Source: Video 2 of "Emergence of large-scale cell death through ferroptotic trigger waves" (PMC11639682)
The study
The authors use cultured human cells and embryonic chicken limbs to study ferroptosis, an iron- and lipid-peroxidation-dependent form of cell death, and how cell death is organised in space and time across large cell populations.

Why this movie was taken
It is part of the basic description of the cell-based assay. Human retinal pigment epithelial cells (hTERT RPE-1) are treated with erastin (10 µM in the standard assay), which blocks cystine uptake and induces ferroptosis. In the standard protocol, about 8 h later a small area (about 0.2 mm², red circle) is exposed to blue light (432 nm) to add reactive oxygen species locally. Nuclei carry a far-red DNA dye (siR-DNA), shown cyan to white; a rise in its brightness is the cell death reporter. White lines are computed borders of the cell death area, with hours after the light exposure in yellow. Fields are stitched tiles from a ×10 objective, generally imaged every 1 h. The file opens with a title card. Scale bar 400 µm.

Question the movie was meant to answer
After a local light exposure in an erastin-treated cell population, where and when do cells die, and how does this depend on distance and time?

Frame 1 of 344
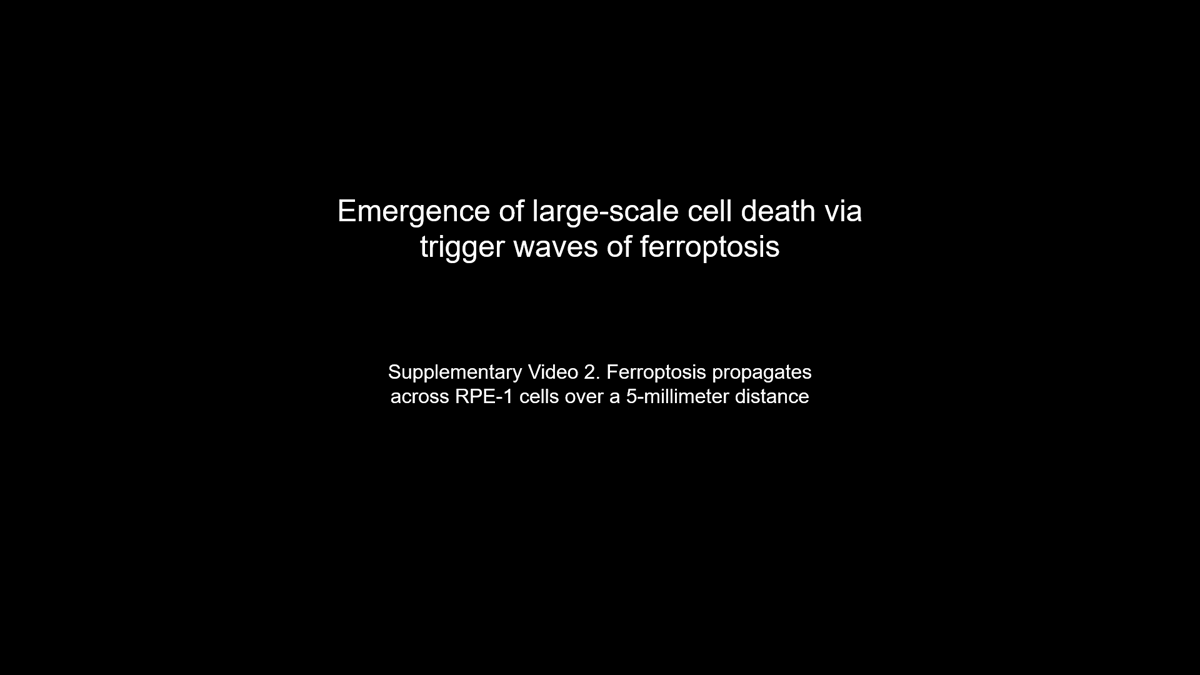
RPE-1 cells, an immortalised human retinal pigment epithelial line, grow as an adherent sheet and keep their membrane lipids from oxidising by importing cystine through system xc⁻. They reduce it to cysteine and build glutathione, which GPX4 uses to detoxify lipid peroxides. Erastin blocks that import, so glutathione should fall and iron-driven peroxidation of polyunsaturated phospholipids should become harder to contain, until membranes fail. By about 8 h in the standard protocol, the cells are probably primed but mostly alive. Blue light then adds reactive oxygen species to one small patch, and the experiment asks whether death stays there or passes to cells that were never illuminated. Passive spread of a diffusing toxic signal should slow and weaken with distance, whereas a self-regenerating signal, renewed by each cell it reaches, should advance at steady speed and strength. Death will be read from brightening of siR-DNA in nuclei, which reports the late outcome rather than lipid peroxidation itself.

No cells are visible yet: this is the title card, so the state of the population before light cannot be judged. Its wording, trigger waves propagating over 5 mm, is the authors' conclusion, to be tested against the coming frames.

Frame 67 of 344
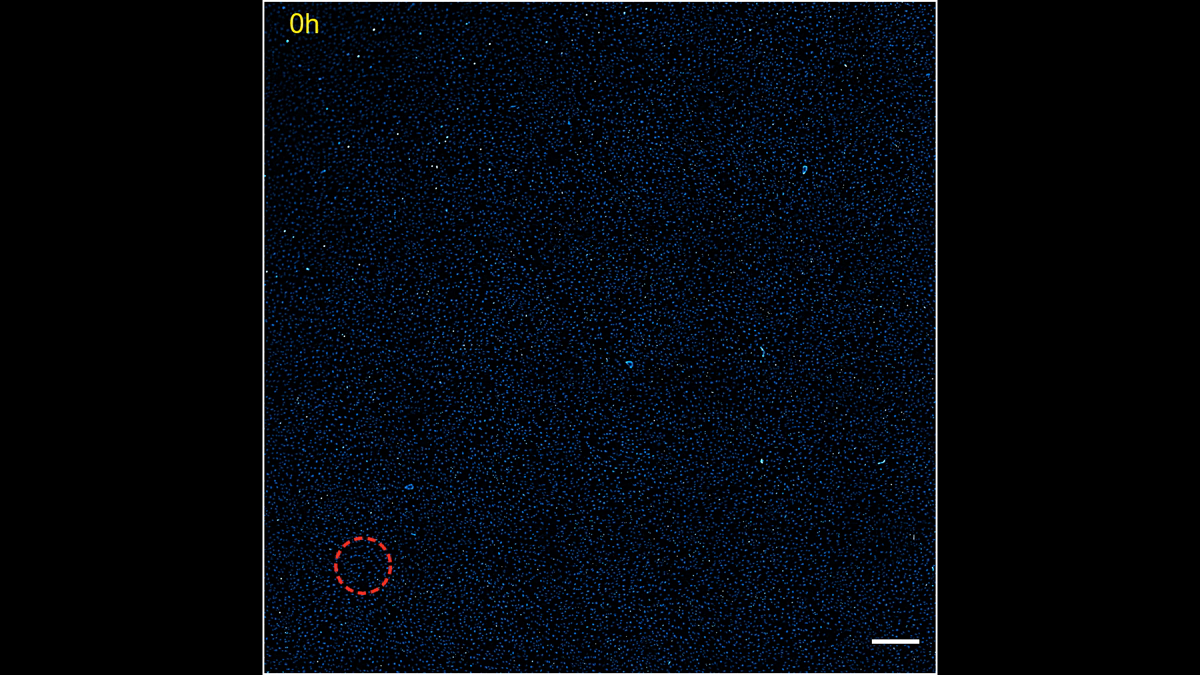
At the time of light exposure, the RPE-1 population is overwhelmingly alive. Nearly every nucleus holds only the faint siR-DNA signal of intact cells, and the nuclei form a dense, nearly continuous sheet about 5.7 mm across. This supports the earlier guess that erastin alone has not yet pushed most cells over the threshold. Their glutathione is probably depleted, but this dye cannot show that.

A few isolated nuclei are already bright across the field. They may be sporadic deaths or, since condensed chromatin also concentrates the dye, dividing cells. They do not cluster into patches and have no death zone around them, so there is no sign yet that they are spreading death.

The cells in the illuminated patch, near one corner, look like their neighbours. Any oxidative damage there has yet to register as nuclear brightening. Starting from one corner leaves millimetres of unilluminated cells, enough to test whether a death signal fades with distance or is renewed.

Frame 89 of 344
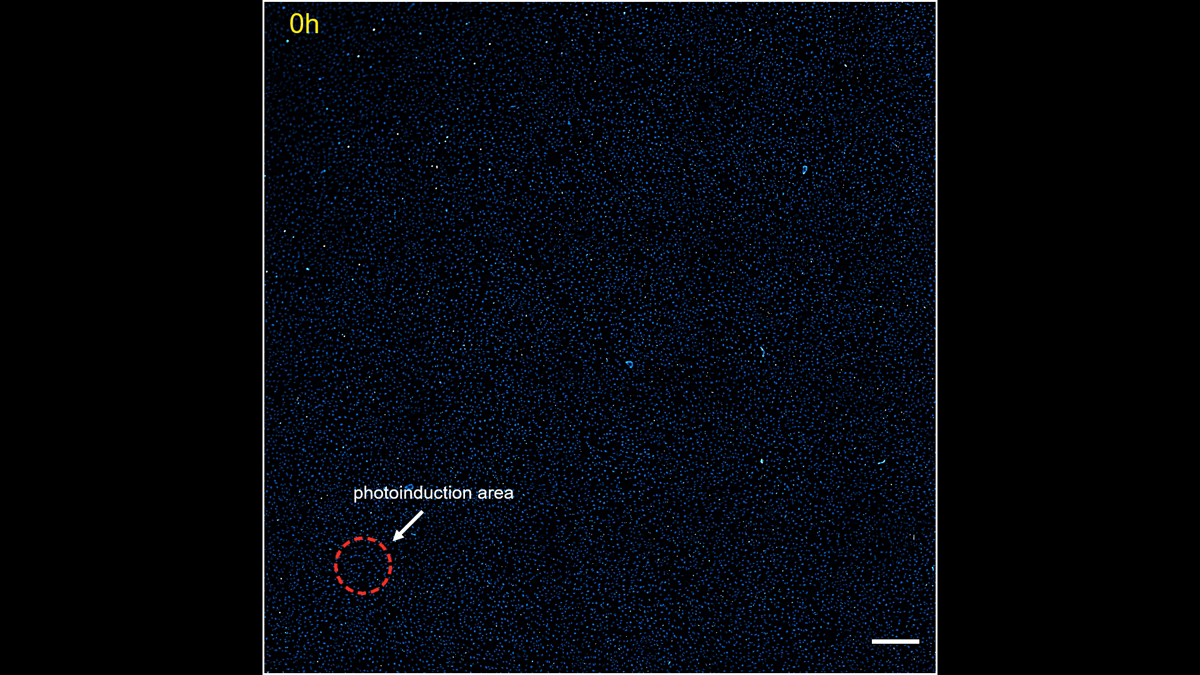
The RPE-1 population has not moved on: the clock still reads 0 h and every nucleus, inside and outside the illuminated patch, keeps its earlier position and siR-DNA brightness. This is the same moment held while the patch is labelled, so it says nothing about how long illuminated cells take to die.

It does fix the size of the trigger. The patch is just under 0.5 mm across and holds roughly 80–90 nuclei, about half a percent of the field's area and of its cells. If death later reaches most of the sheet, light damage alone could not account for it. The cells outside would have to receive something from dying neighbours, or die of erastin on their own schedule. Spontaneous death should appear in scattered places, whereas transmitted death should start at the patch and reach farther cells progressively later.

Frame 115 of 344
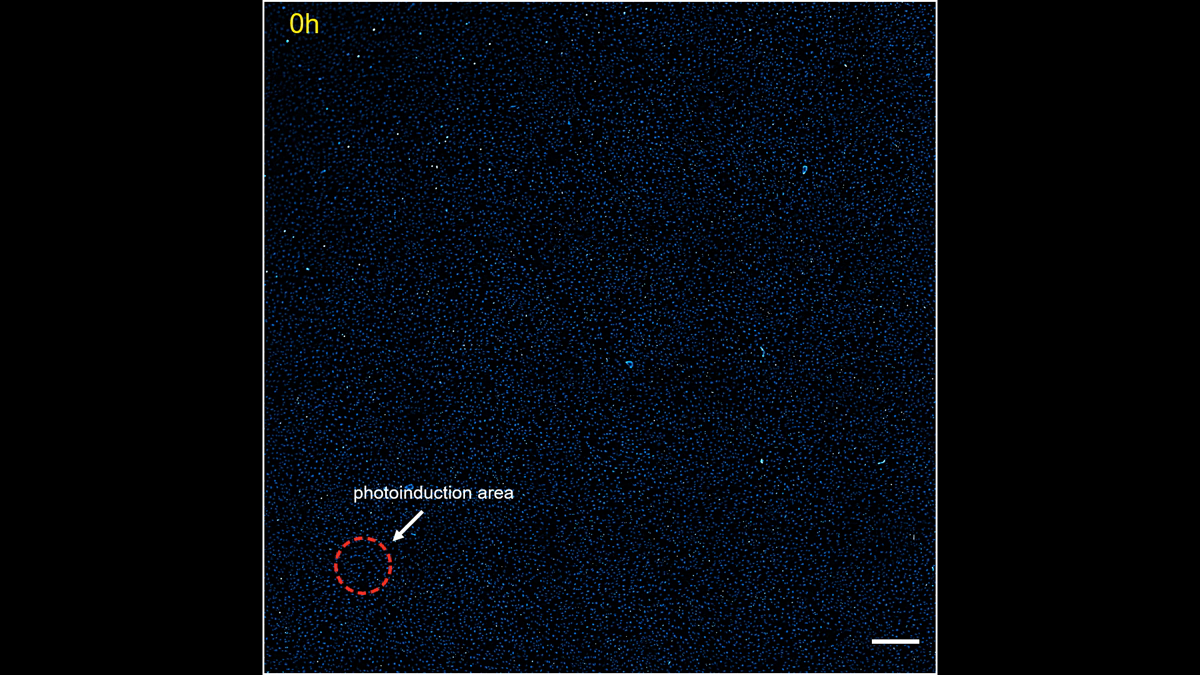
The RPE-1 population shows no biological change: the clock still reads 0 h, and the same nuclei keep the same positions and siR-DNA brightness, so this is still the held starting image and not a measured delay before death.

One earlier point needs adjusting: the isolated bright nuclei are not evenly scattered but somewhat more frequent in one sparser part of the sheet, about 3 mm from the illuminated patch. A few sit in close pairs, as the separating chromosomes of a dividing cell would, though a still image cannot exclude cells already dying from erastin. If they are dying and can pass death on, that region should later start its own death zone, independent of the light. If they are dividing or dying without effect on neighbours, the first zone should start at the patch.

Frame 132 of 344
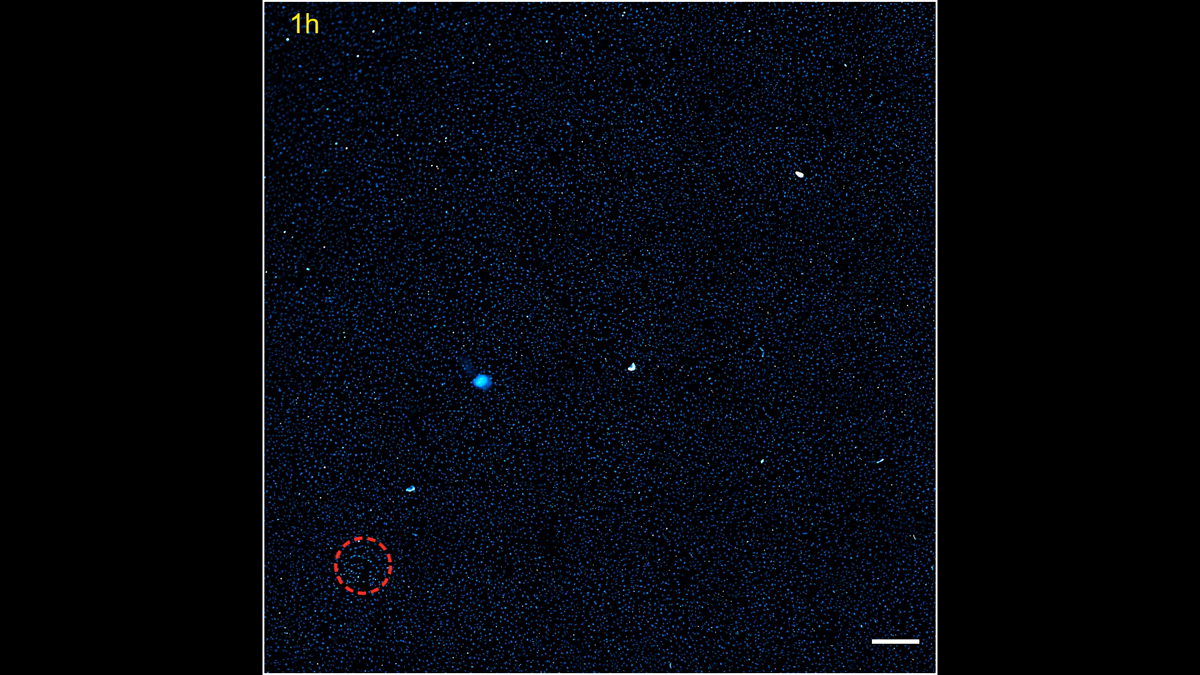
The illuminated RPE-1 cells appear to be the first to respond: 1 h after light, nuclei inside the patch have a somewhat stronger siR-DNA signal than those just outside, where the sheet is still intact. The rise is modest and no death border is drawn yet, so these cells are probably only beginning to die. Blue light likely made reactive oxygen species through the cells' own photosensitive molecules, such as flavins, tipping lipid peroxidation past what their weakened glutathione-GPX4 defence can contain. Confinement to the patch fits direct light damage and does not yet show transmission.

About two thirds of the isolated bright nuclei persist in place after an hour, which makes division a less likely explanation for those and favours cells already dead or dying; the third that are lost may include dividing cells. Neighbours of the persistent ones have not followed, so a single death may be too weak a source to start a spreading zone. The large new bright body between the patch and the field's centre is far bigger than a nucleus and is probably debris that has come to rest on the sheet, not a second death focus.

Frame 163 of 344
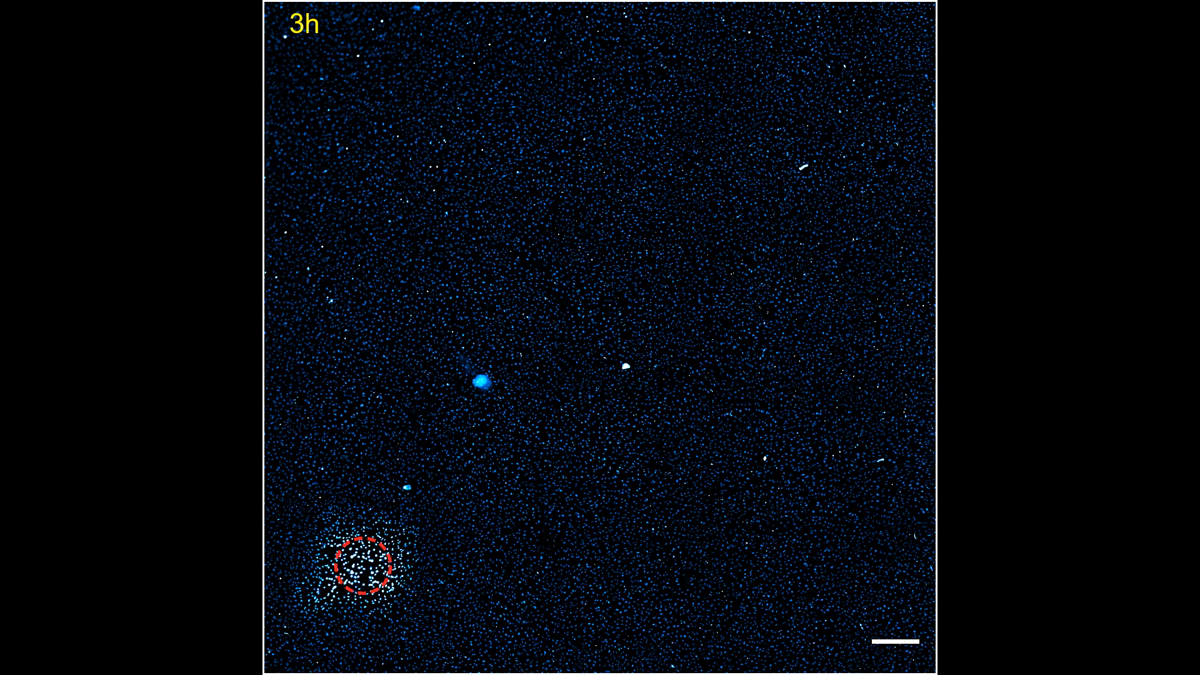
Death has now moved beyond the illuminated patch into RPE-1 cells that were not deliberately exposed. At 2 h the patch nuclei became strongly bright with siR-DNA, confirming that their modest rise at 1 h was the start of death, and only a thin fringe outside had begun to follow. By 3 h nuclei about 200 µm beyond the patch edge have brightened, and nearer 400 µm on the side toward the field's corner. They grow dimmer outward, as expected if farther cells are at an earlier stage of dying.

This order favours a signal passed from dying cells, perhaps carried by lipid peroxidation, over erastin killing each cell on its own schedule: the distant sheet remains dim, and the isolated bright nuclei still have no death zones. Stray light giving a weaker, slower-acting dose could also produce such a halo, as could a toxic product diffusing outward. Continued advance at steady speed and eventual full brightness far away would argue against both.

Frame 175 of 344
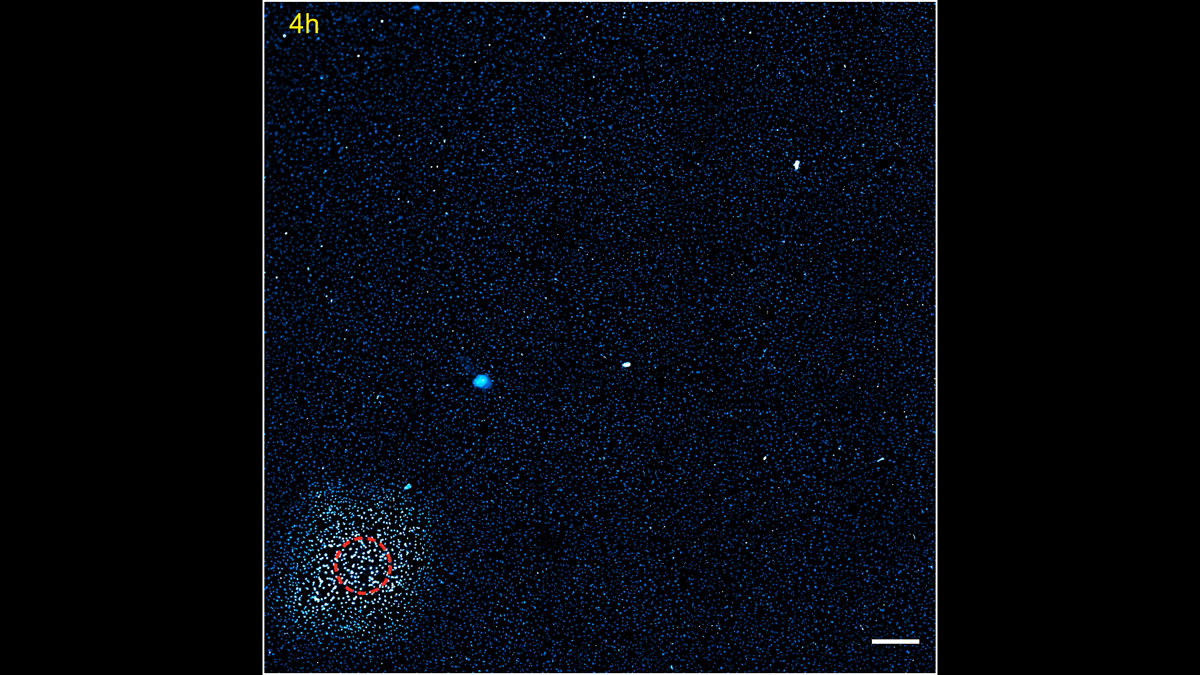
Death keeps passing outward through RPE-1 cells that were not targeted by the light, and it does not weaken as it goes. Between 3 and 4 h the zone's edge advances roughly 200 µm, several cell spacings, to about 350–500 µm beyond the patch, with no obvious slowing since the previous hour. Nuclei that formed the dim fringe at 3 h now hold strong siR-DNA signal, and a new dim fringe lies outside them. The fringe was therefore an early stage of dying, not a milder, sublethal outcome.

The dead area is now several times the illuminated one, as expected if each dying cell renews the signal, probably through propagating lipid peroxidation. Two hourly steps cannot yet exclude diffusion from the patch or delayed killing by stray light. The advance is somewhat uneven by direction, and local cell spacing or sensitivity may contribute.

The distant sheet remains dim and the isolated bright nuclei still start no zones, so erastin-treated cells stay alive until the front arrives.

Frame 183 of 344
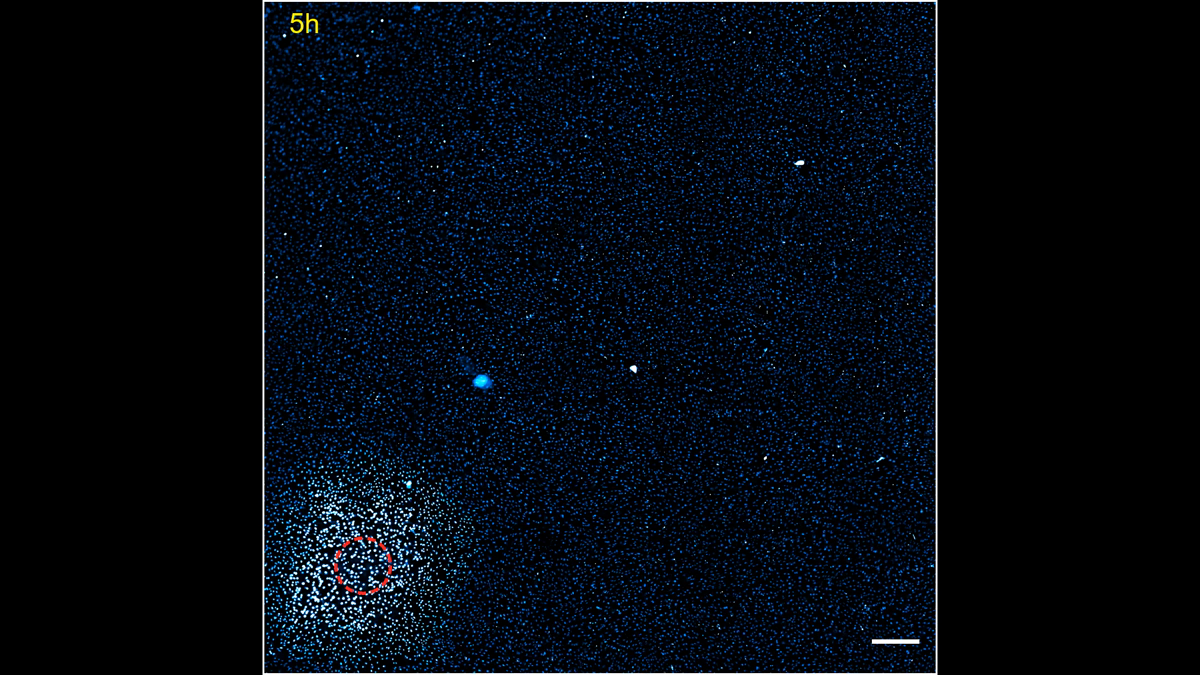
Death is passing through the RPE-1 sheet at least as fast as before, which is hard to explain by a toxic product simply diffusing from the patch, since that should slow and thin out. Between 4 and 5 h the outer edge of siR-DNA brightening moves roughly 300–350 µm, against about 200 µm in the previous hour, and now lies about 700–800 µm beyond the patch. The earlier fringe has become strongly bright and a new dim fringe has formed outside it, so farther cells repeat the same course to death later.

Each dying cell probably renews the signal, with lipid peroxidation and the reactive oxygen species it sustains tipping glutathione-poor neighbours over the threshold. A delayed effect of stray light is also less likely this far out, though not excluded. The side that lagged has largely caught up, so the zone is rounder and the earlier directional unevenness was partly transient. Beyond the fringe, cells remain dim, so the population is still dying in order of distance.

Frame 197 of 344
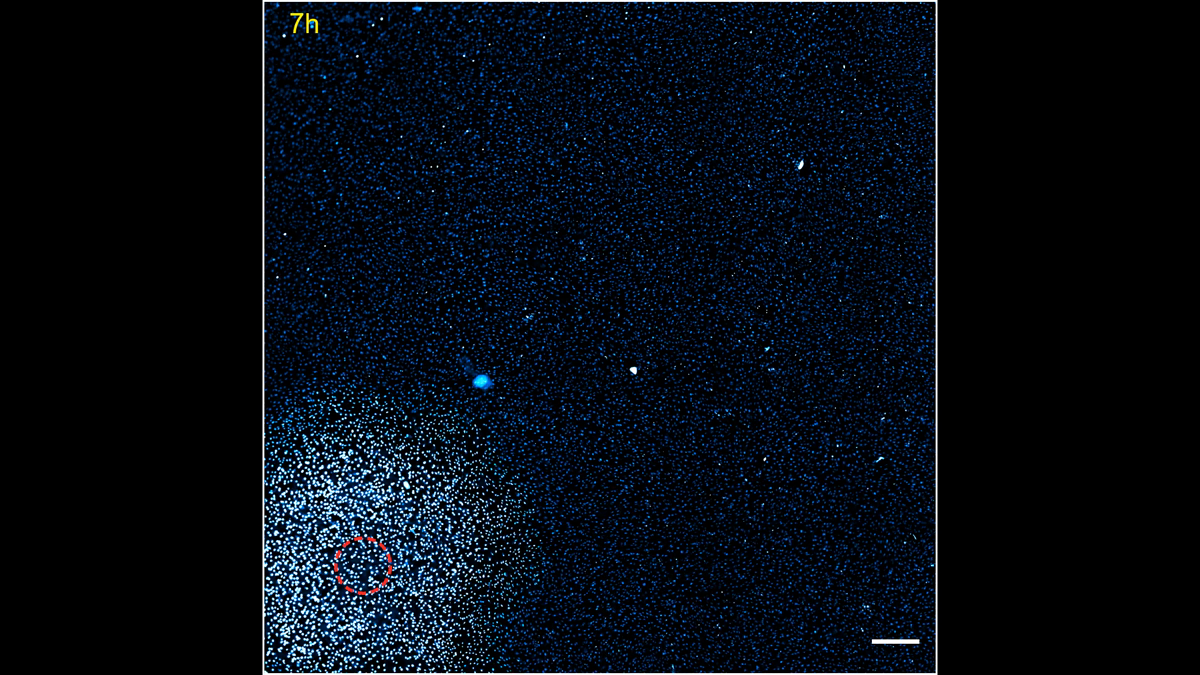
The death signal is sustaining itself through the RPE-1 sheet, because a front that has travelled more than a millimetre beyond the light is still moving at about the same pace. From 5 to 7 h its outer edge advances some 550 µm, to roughly 1.3 mm beyond the patch. That is about 250–350 µm in each hour, or near 5 µm per minute. A substance diffusing from the patch should by now be clearly slowing, and stray light is an increasingly strained explanation.

The fringe of partly brightened nuclei is about 500–700 µm deep, so at this speed a cell probably takes around two hours from first detectable siR-DNA rise to full brightness. Peroxidation in the cells could run ahead of this late reporter.

Nuclei in the patch, first to die, are still nearly as bright as at 3 h and match those on the side toward the field's centre, although they look smaller than those on the opposite side. There is thus no clear sign that chromatin or dye is being lost in the hours after death, and siR-DNA can serve as a lasting mark of where cells have died. Ahead of the front, cells remain dim and no independent zone has started.

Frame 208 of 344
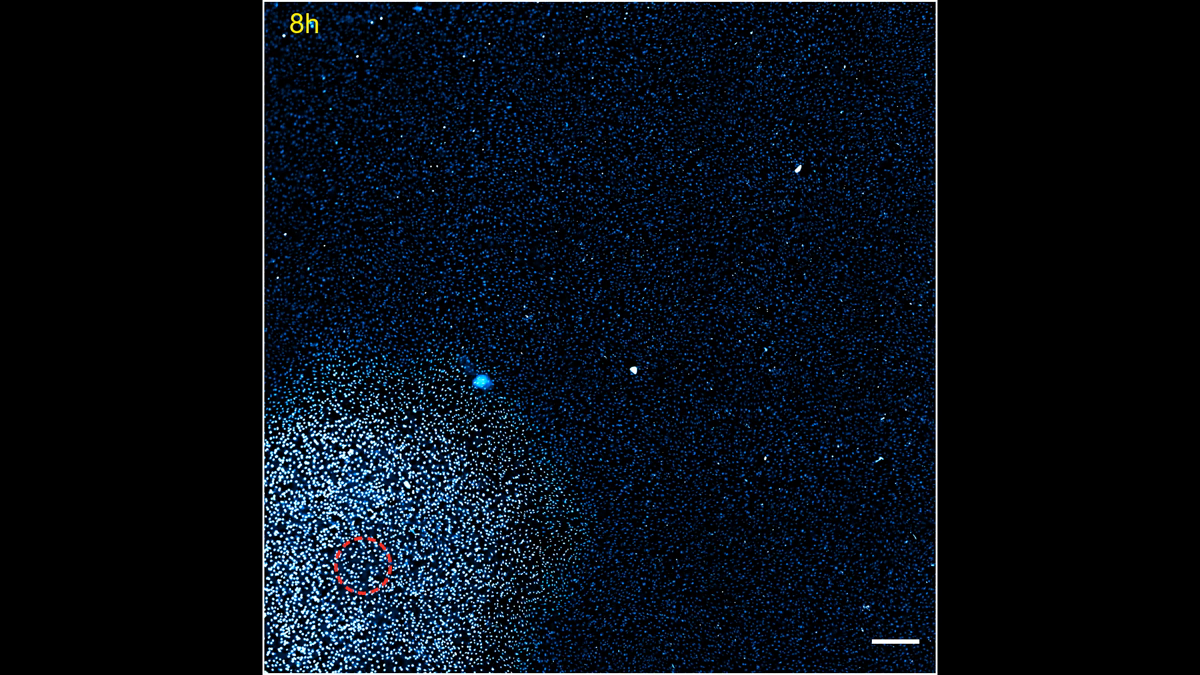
The death front keeps its speed, and may have gained some, now that it has passed about 1.6–1.7 mm beyond the illuminated patch. Between 7 and 8 h the edge of siR-DNA brightening advances roughly 300–400 µm, slightly more than in earlier hours, though one hourly step read off a diffuse edge cannot establish acceleration. Simple diffusion would have carried the 5 h front, then at 700–800 µm, to only about 1 mm by now, so the dying RPE-1 cells are probably renewing the signal through lipid peroxidation.

The nuclei just outside the 7 h zone have brightened, while the former fringe is approaching full intensity. The cells farther out repeat the same sequence without a weaker response.

The large bright body, which has kept its place, now lies at the edge of the zone. Its neighbours stayed dim until the front reached them, so it was not a second source. Ahead of the front, cells remain dim.

